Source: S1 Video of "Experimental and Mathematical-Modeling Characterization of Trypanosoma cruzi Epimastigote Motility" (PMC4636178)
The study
The authors film live epimastigotes (the flagellated form found in the insect vector) of Trypanosoma cruzi, extract their trajectories by image analysis, measure step and velocity statistics, and build a mathematical model of the movement. Two strains are used: wild-type CL-Brener and a transgenic strain with an extra copy of the LYT1 gene.

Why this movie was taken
It is the typical example recording for the wild-type strain; the transgenic strain is in S2 Video. Single panel, phase contrast, 40X objective, no fluorescent marker. Parasites from log-phase culture are in medium between slide and coverslip, held about 10 µm apart by 10 µm latex beads mixed into the sample, so that movement is nearly two-dimensional; the glass was treated to prevent attachment. Parasites may appear as dark or white figures on grey. Red marks are overlaid on some objects; the paper does not explain them, but they are probably tracked centroid positions. Recorded at 30 frames per second at 25°C; whether the file keeps every frame is not stated. No clock or scale bar is visible.

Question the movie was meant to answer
How do individual wild-type epimastigotes move, and what do their paths look like over time?

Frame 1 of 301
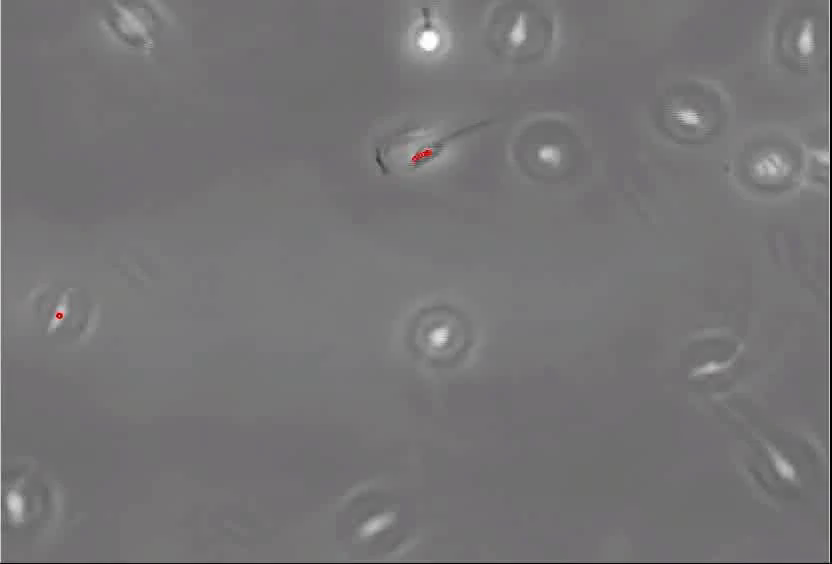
Each *Trypanosoma cruzi* epimastigote is a self-propelled spindle-shaped cell whose single flagellum emerges near its anterior end. The best-resolved parasite here shows this layout, with a dark, tapered body continuing into a long, thin, gently curved flagellum. Work on trypanosomatids shows that dynein slides the microtubule doublets of the 9+2 axoneme, and the paraflagellar rod beside it helps shape the beat. Waves running from tip to base pull the cell flagellum-first, while base-to-tip waves can slow or reorient it. At this scale viscosity overwhelms inertia, so a cell stops almost as soon as its beat does, and its path should record changes in flagellar activity. The recording asks how wild-type cells combine progress, turning and staying in place.

The parasites are dispersed and point in various directions, with no shared heading. Many appear as bright, compact bodies inside rings, probably because they lie at other depths or are tilted in the roughly 10 µm gap, so a hidden flagellum does not mean an absent one. The very bright round object with a short dark projection could be a rounded cell or a bead touching a parasite. Red marks lie along the resolved cell's body, and one sits on a cell at the far left, but a single frame cannot yet show who is swimming.

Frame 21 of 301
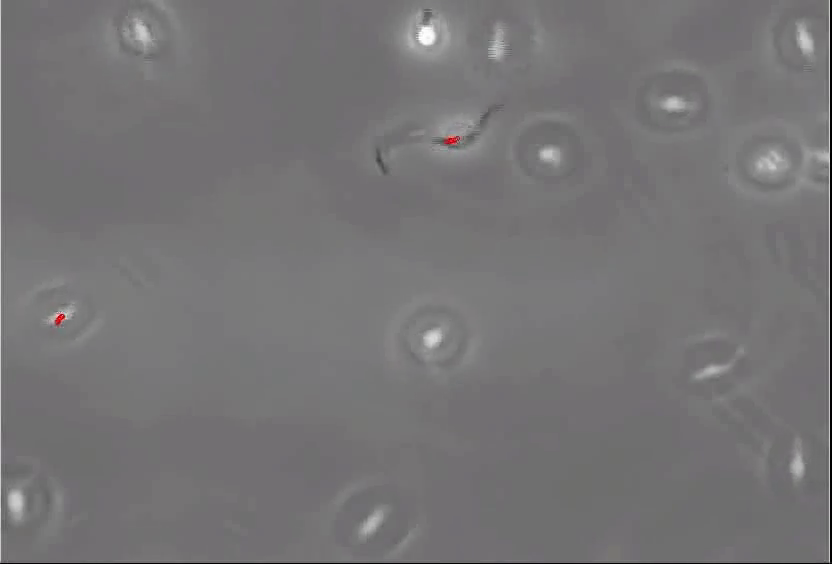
The best-resolved epimastigote is swimming flagellum-first: its body advances steadily toward the flagellar side by roughly a body length, in about 0.7 s if the file keeps every frame. The flagellum goes from nearly straight to strongly bent, while the body swings to a new angle. This fits tip-to-base waves pulling the cell and making it yaw, though the sampling cannot show wave direction. The dark hook behind it stays put as the body draws away, so it is probably a separate cell or debris.

Other cells behave differently. The parasite beside the very bright object wobbles nearly in place, then shifts abruptly at the end, blurred by its speed, perhaps as its beat changes. The lower-right cell mostly pivots, the far-left marked cell turns with little displacement, and several cells barely move. Such unsynchronised behaviour argues against bulk flow and suggests each cell controls its own beat. The red marks follow the swimmer's body, so they do not preserve its whole path.

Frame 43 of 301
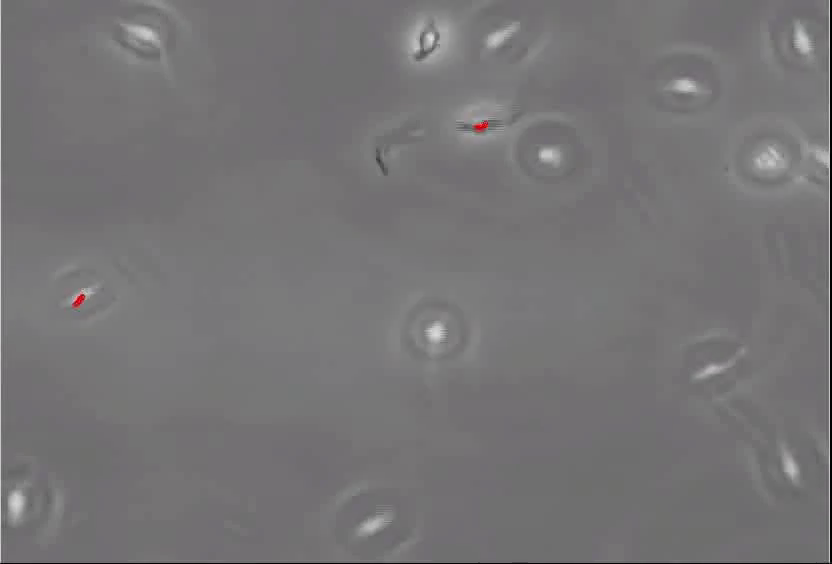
The marked epimastigote keeps swimming flagellum-first, advancing along a nearly straight path while its body rocks. The body tilts steeply, then swings back almost to its starting angle, and the flagellum bends one way and then the other. At this scale each sideways swing is largely undone by the next, so a symmetric beat can probably give a straight net path. The true beat may be faster than this sampling shows.

The far-left marked cell, earlier seen mainly turning, now travels steadily along its long axis, covering nearly as much ground as the first swimmer. A cell at upper right drifts sideways to its long axis, while others barely move, so again the cells share no common flow.

The very bright round object turns into a dark-outlined, elongated form with a short tail. It is therefore more likely a parasite tipping from end-on toward the focal plane, or uncurling, than a bead alone. Its neighbour and the upper-left cell mainly reorient in place.

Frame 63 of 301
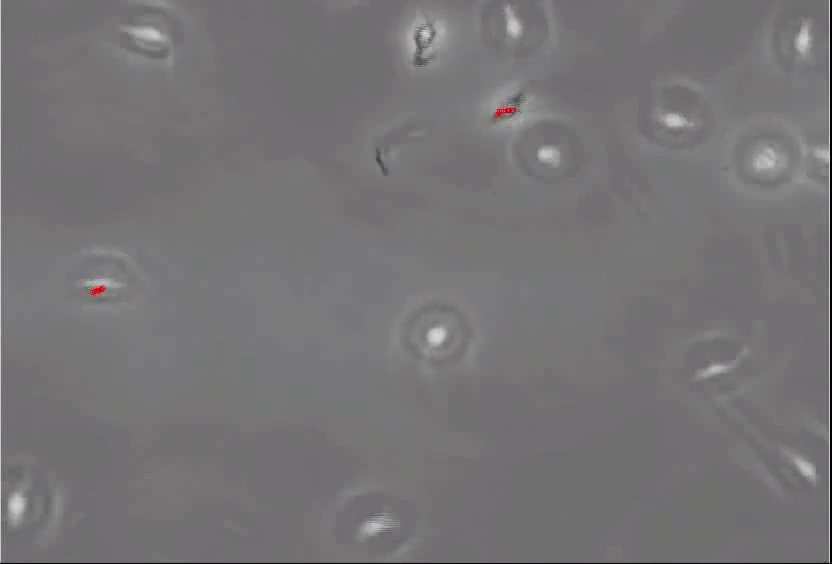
The cells now show two styles of movement. The first marked epimastigote still swims flagellum-first, but its heading bends: it gains little ground at first while its body tilts and its flagellum swings from side to side, then advances faster along the new heading. The bends probably stopped cancelling evenly, so the asymmetry steered the cell before forward thrust recovered. The far-left marked cell also keeps advancing while its body turns through a shallow angle, giving a gently curved path.

The upper-right cell instead makes a tight partial loop in bursts, moving one way, turning sharply and then doubling back. It travels about twice its net displacement, so speed alone would overstate how far it gets. Frequent beat reversals or strongly asymmetric bending could produce this, but its flagellum is not resolved.

The bottom cell rocks back and forth, and the dark-outlined parasite flexes in place, showing activity without progress. The neighbouring round bodies barely move, which again argues against drift.

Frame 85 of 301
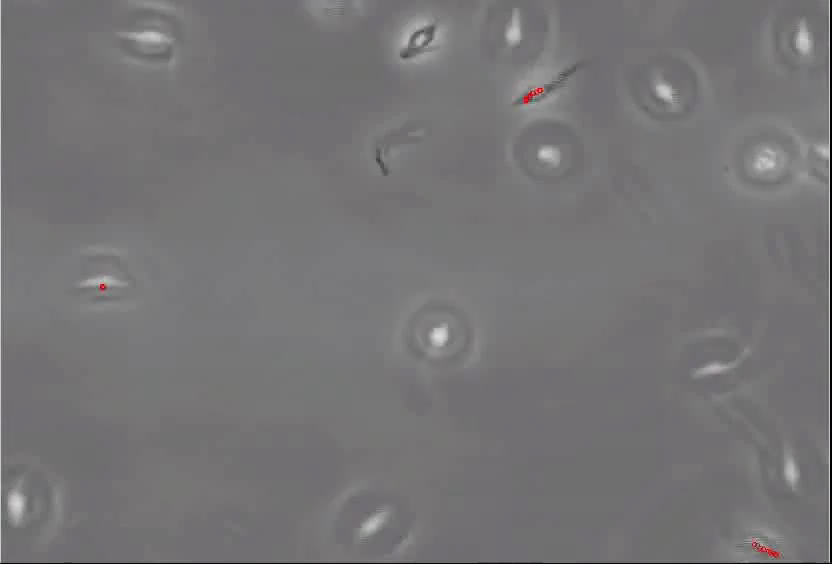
The epimastigotes keep switching between turning, running and pausing. The upper-right cell, which was looping, first swings its long axis through a steep angle with almost no travel, then advances along roughly that new axis. A turn followed by a run suggests strongly asymmetric bending giving way to a more regular propulsive beat, though its flagellum remains unresolved.

The first marked swimmer continues flagellum-first. Its flagellum kinks and sweeps to either side while the body advances gradually, then cell and flagellum line up as it speeds up along a slightly steeper heading. The far-left cell, which had been advancing, nearly stops. Its red marks shrink to one point, so they are probably a short trail of recent positions.

Another parasite enters at the lower-right edge, leaving a long trail that shows faster swimming. The lower-right cell mostly pivots and the dark-outlined one flexes in place. Such contrasts between cells in the same medium again point to separately regulated flagella.

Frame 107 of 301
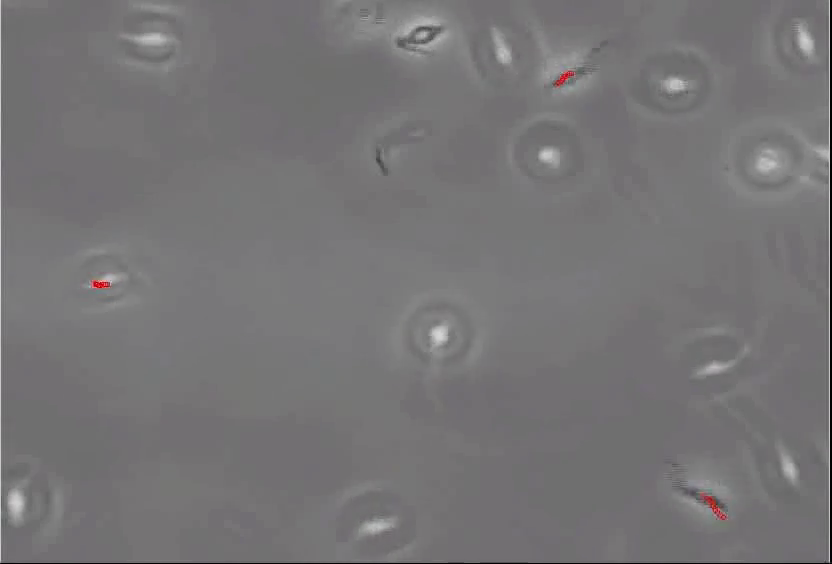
The epimastigote that entered at the lower-right edge makes the clearest run so far, covering nearly twice the distance of the first marked swimmer. Now fully visible, it also swims flagellum-first, its trail of marks extending behind the moving body, so both resolved swimmers fit a flagellum that pulls. Its body rocks and its flagellum bends, but the heading holds, as expected if opposing bends largely cancel. The first swimmer advances more slowly as its body swings shallow and then steep. Both flagella break into comb-like stripes, probably from interlacing, suggesting that they shift within a single frame.

The upper-right cell's run has largely ended: it mainly rotates toward a shallower angle with little travel. The far-left cell rocks and backtracks slightly, so its lengthened mark trail does not signal a sustained run. The dark-outlined parasite turns and flexes in place. One cell near the first swimmer slides the opposite way as it tilts, so a shared current cannot explain both motions.

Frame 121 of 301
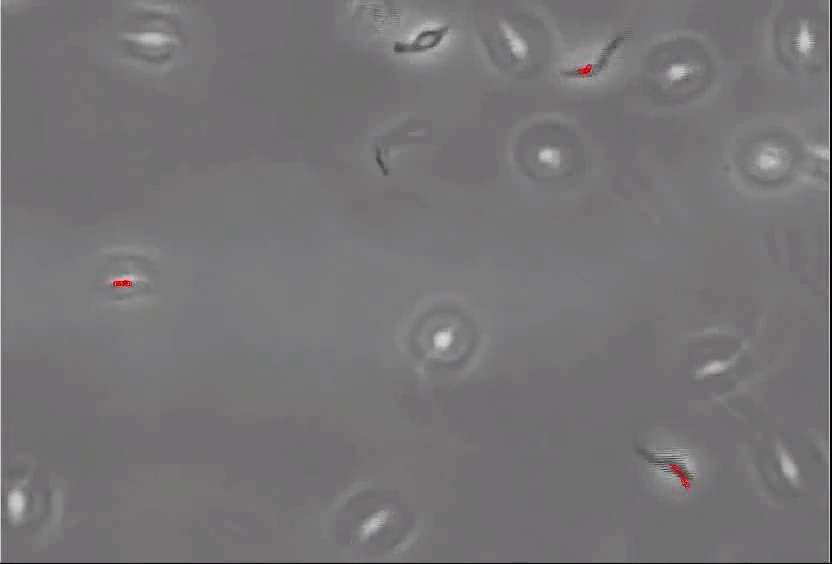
The fast epimastigote at lower right keeps swimming flagellum-first at an even pace, covering as much ground in the second half of the interval as in the first and about twice as much overall as the first swimmer. Its body and flagellum alternate between straight and bent, so the bends change the cell's pose many times without visibly costing it speed. When briefly straight, the body brightens at its centre, probably because it rolls or tilts in depth.

The first swimmer also keeps close to its earlier pace. Its body swings nearly flat while its flagellum stays steep, leaving a sharp bend between them. Its mark trail shrinks to a cluster as it does so, but the advance resumes with each swing. The shortened trail therefore reflects the body rocking back across its own path more than a loss of thrust.

The far-left cell has resumed a smooth run along its long axis, so its earlier stall was a pause. The bottom cell pivots early, then largely holds its new angle, while the dark-outlined parasite again flexes in place.

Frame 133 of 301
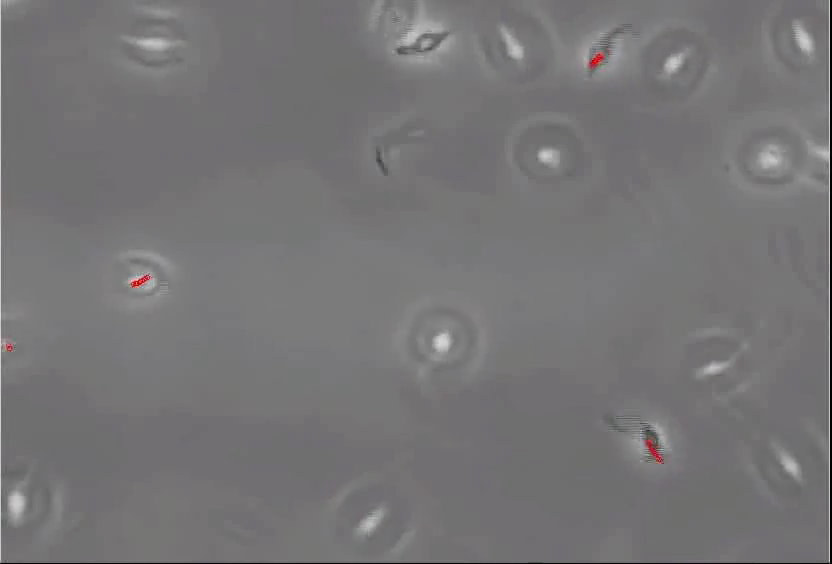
The fast epimastigote keeps up its flagellum-first run at an unchanged pace. Its body and flagellum swing in opposition: with the body shallow, the flagellum points steeply; when the body steepens, the flagellum sweeps shallow. In viscous fluid a free cell cannot generate net torque, so a sideways flagellar sweep should turn the body the other way. Opposite poses appear in neighbouring frames, so the beat is quick, probably about 12 cycles per second or more if the file keeps every frame. Any slower swing seen by comparing spaced frames is not the beat itself.

The first swimmer rocks more slowly, with about seven visible swings per second over its run so far. Its bend relaxes as its body swings from nearly flat to steep, and it advances a little under half as far as the fast cell. The difference in pace could come partly from beat rate. The far-left cell runs on, then veers, perhaps as its bending becomes asymmetric. Another marked parasite appears at the left edge, its direction not yet readable. The dark hook stays still.

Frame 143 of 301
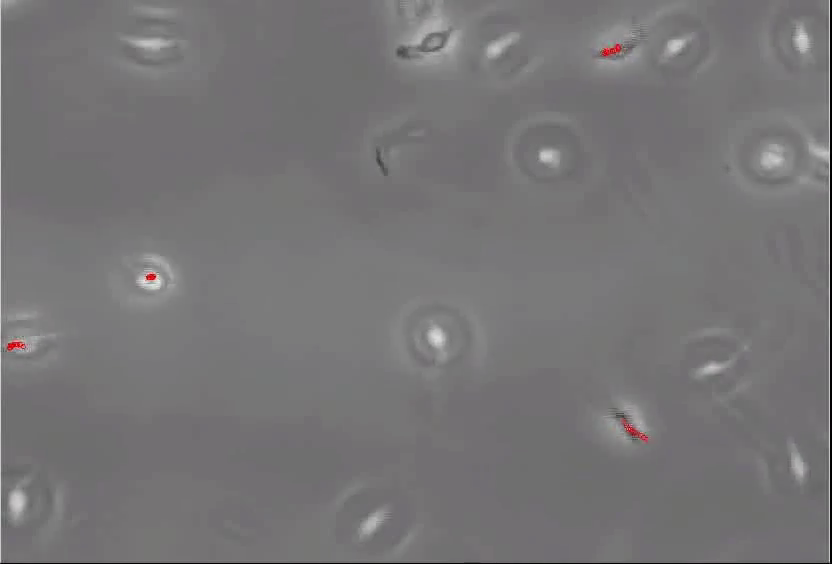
The fast epimastigote sustains its flagellum-first run while its body and flagellum pass again through opposed bends and a straight alignment. By the end the flagellum is barely visible, probably blurred by its motion or bent out of focus. The advance is not interrupted, so losing sight of it does not mean the beat has stopped.

The first swimmer keeps advancing at about its usual pace. It straightens briefly, then its body swings toward shallow, so rocking and forward thrust continue together.

The far-left cell's run ends after its veer. Its mark trail collapses to a point and its body becomes compact and bright, probably because it tips toward end-on. Part of this stall could therefore be movement in depth. The parasite at the left edge is now entering the field along its long axis.

The cell beside the dark-outlined parasite swings abruptly through a large angle with little travel, and the lower-right cell steepens from oblique toward upright: both reorient without a run.

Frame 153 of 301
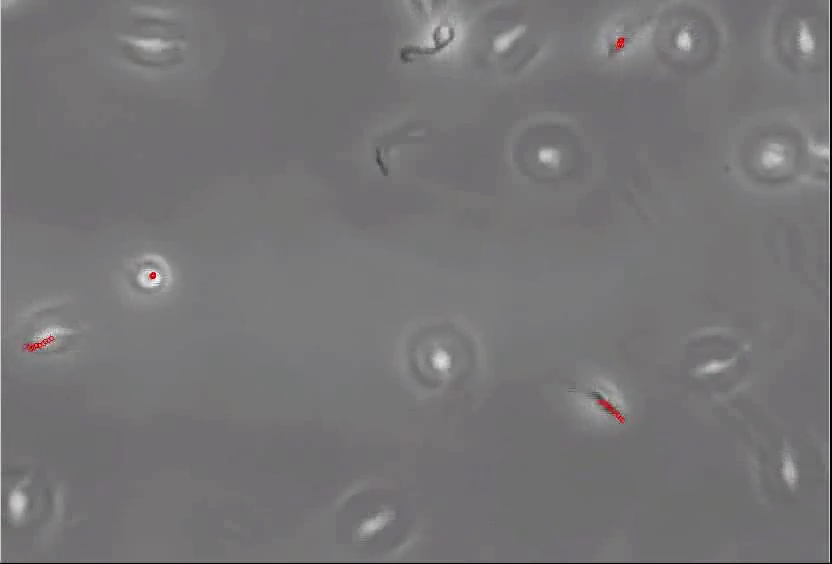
The left-edge parasite has joined the runners, entering the field at a pace close to the fast epimastigote's. Its mark trail stretches out, then bends as its body tilts, so it steers while advancing.

The fast epimastigote continues flagellum-first, passing through bent and straight alignments, yet its trail becomes almost a straight line. The visible rocking therefore still averages out into directed travel. The first swimmer slows somewhat: its body swings between shallow and steep while its trail contracts to a cluster, so for a moment its bending yields less forward thrust.

The central compact parasite holds still for the first half of the interval, then shifts abruptly to one side of the fast swimmer's line of approach. Its neighbours do not follow, so its own flagellum probably drives the move, though it is unresolved; a stationary, compact body need not be inactive. The far-left cell remains stalled and compact, as expected if it is still near end-on. The dark-outlined parasite curls one end without travelling.

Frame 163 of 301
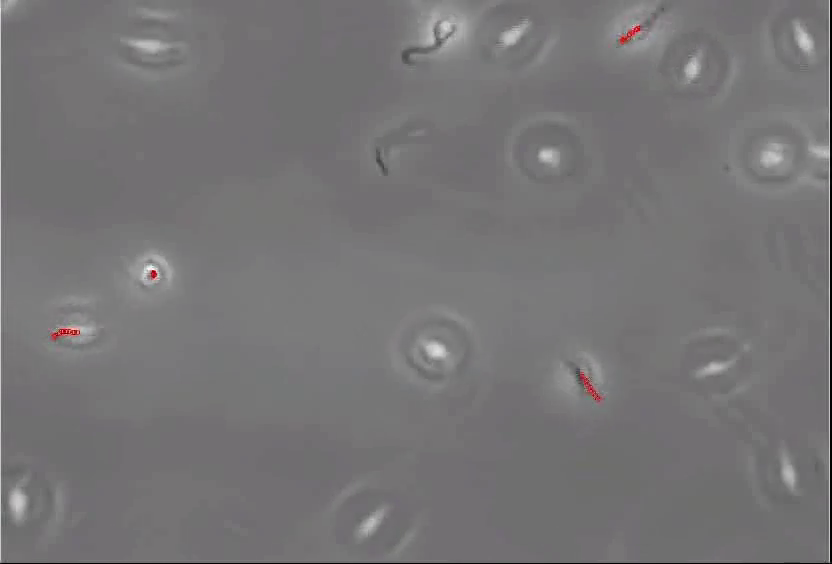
The first swimmer, which had slowed, recovers forward thrust. Its body initially swings between shallow and steep with little travel, then lines up with its flagellum and advances flagellum-first as its mark trail lengthens. This fits a brief spell of less propulsive bending giving way to a beat whose thrust adds along one axis.

The compact parasite beside it moves in a brief burst away from it, then nearly stops. The swimmer's flagellum was pointing toward this cell, so a push or local flow is possible, but the cell's own unresolved flagellum could equally drive the move.

The fast epimastigote keeps running, but its path steepens, while the left-edge parasite turns from a slanted course onto a nearly flat one, its body swinging into line. Both steer without stopping, probably through modest asymmetry in the beat. The central cell edges back in the opposite direction to its earlier shift, while the far-left cell remains compact and stalled.

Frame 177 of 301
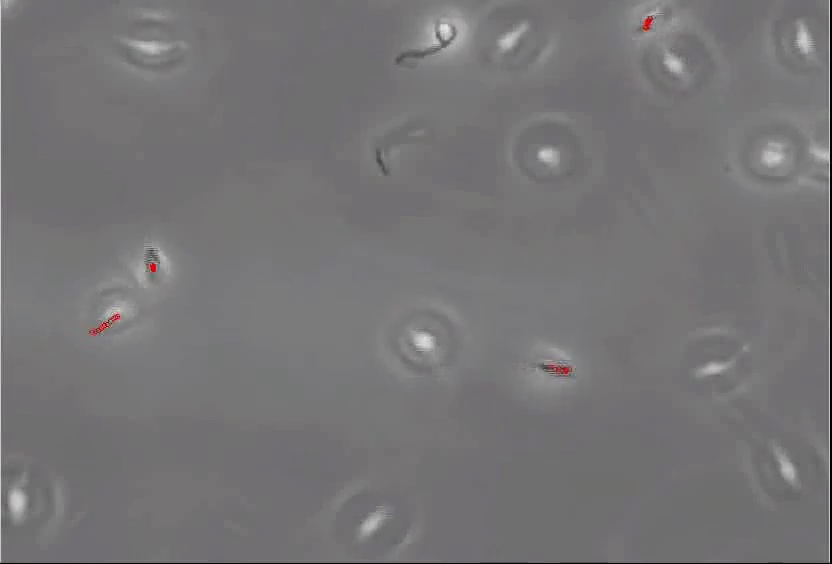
The fast epimastigote changes direction in a run-turn-run sequence: it advances along its steep course, almost stalls while its body swings to nearly horizontal, then sets off flagellum-first along the new axis. Its mark trail shortens, then lengthens again. Bending probably became asymmetric enough to rotate the cell at the expense of thrust, unlike its earlier turns made without stopping.

The far-left cell, compact and stalled until now, shows a thin dark projection and then an elongated dark body, with little travel. This supports the idea that it was near end-on and is tipping back into the plane. The left-edge runner curves toward it, but the projection appears before the two are closest, so contact is an unlikely trigger.

The first swimmer slows only briefly as it bends, and still gains ground over the interval. The compact cell beside it now tilts and slides back beneath it, which weakens the idea of a simple push. The central cell loops through a small detour, again independently of its neighbours.

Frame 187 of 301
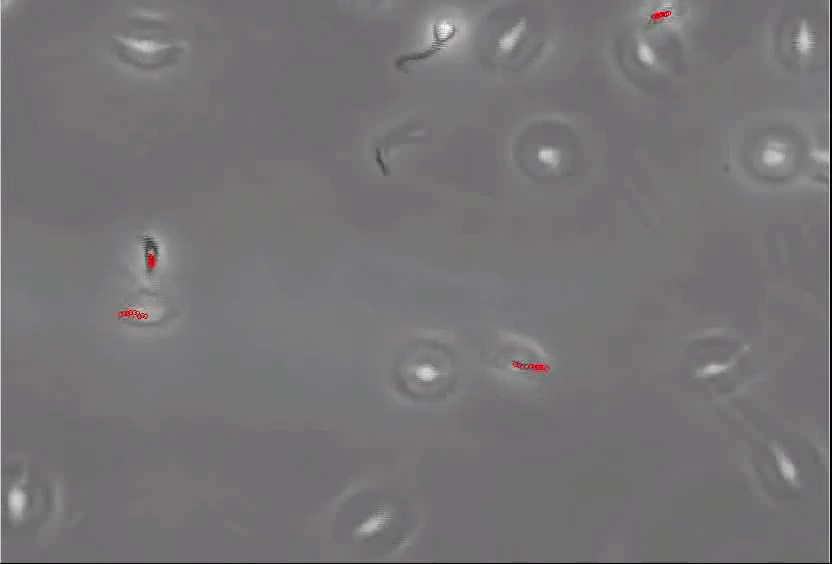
The fast epimastigote now holds the course it chose in its last turn, so that turn was a lasting change of heading and not a brief swing. It keeps advancing along a nearly flat path, but its dark body fades and a pale arc appears beside it, probably because it is rolling or climbing out of focus.

The left-edge runner bends its path from a slant to nearly flat and passes below the far-left cell without stopping. That cell stays almost in place, rocking as its elongated dark body remains visible, so being back in the focal plane has not yet brought a run.

The central cell, barely moving at first, slips sideways to the fast swimmer's path in a quickening burst. The gap between them makes a direct push unlikely, and its own unresolved flagellum probably drives the move. At the top, the first swimmer turns from steep to shallow while the cell beneath it steepens and slides the opposite way, again ruling out a uniform current.

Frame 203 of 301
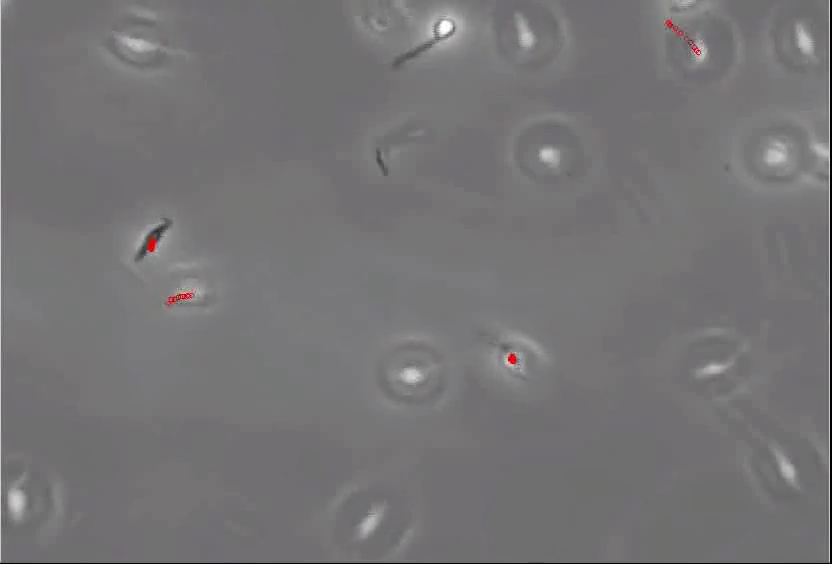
The fast epimastigote's run ends. After a short further advance it stops, and its mark trail collapses to a point while its body, with a thin dark projection, stays put. Its earlier fading suggests it tipped in depth, so part of the stall may be vertical movement. The rest could be a weakened beat. The central cell keeps looping, going out and back while the fast cell is stationary, further evidence that it drives itself.

The far-left cell elongates and swings from upright to oblique. It also creeps toward the end that bears its projection, at about a third of the runner's pace, so lying flatter in the plane comes with a little real thrust. The left-edge runner passes it at a fairly steady pace, climbing and then levelling off.

At the top, the first swimmer and its compact neighbour overlap, and the mark trail then follows the compact-looking cell as it moves away. The tracker has probably switched cells, so this sudden run should not be credited to the first swimmer, whose striped outline stays behind at the field's edge. The dark-outlined parasite straightens its bent tail, probably its flagellum, without travelling.

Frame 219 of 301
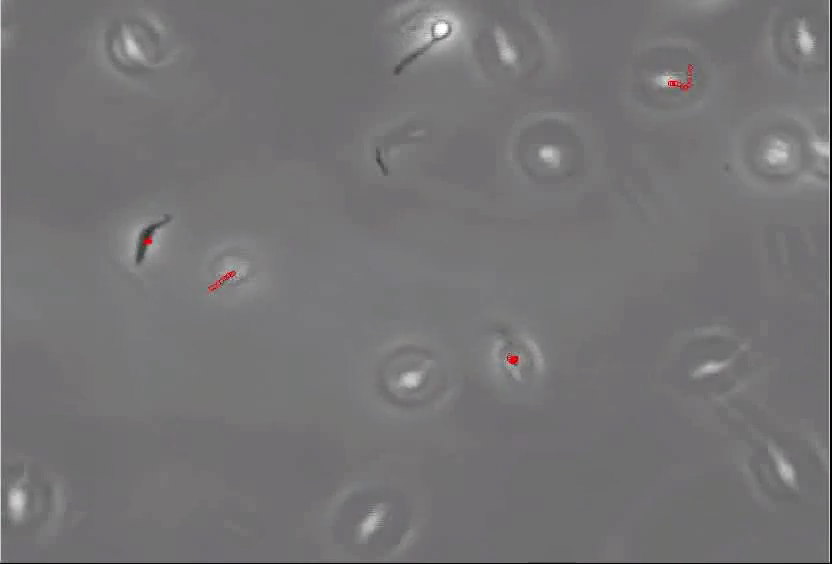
The central parasite shows how an active cell can gain no net ground: it moves out in a short burst, turns and returns almost to its starting point. Its unresolved flagellum probably switches between opposing or asymmetric beats, although a loop through depth could contribute.

The compact cell at upper right, whose marks were taken over from the first swimmer, slows, turns sharply and sets off again, then veers a second time. Its mark trail preserves that hook, so the turns punctuate a run and do not end it. The left-edge runner instead curves gradually from nearly flat to oblique while keeping its pace, as modest beat asymmetry could produce.

The formerly fast epimastigote stays stalled, but its body and thin projection rotate toward upright; it is reorienting, not inactive. The far-left cell also bends and pivots in place, now clearly in focus, so tilt in depth cannot explain its continued lack of travel. The dark-outlined parasite hardly moves even as a neighbour slides up against it.

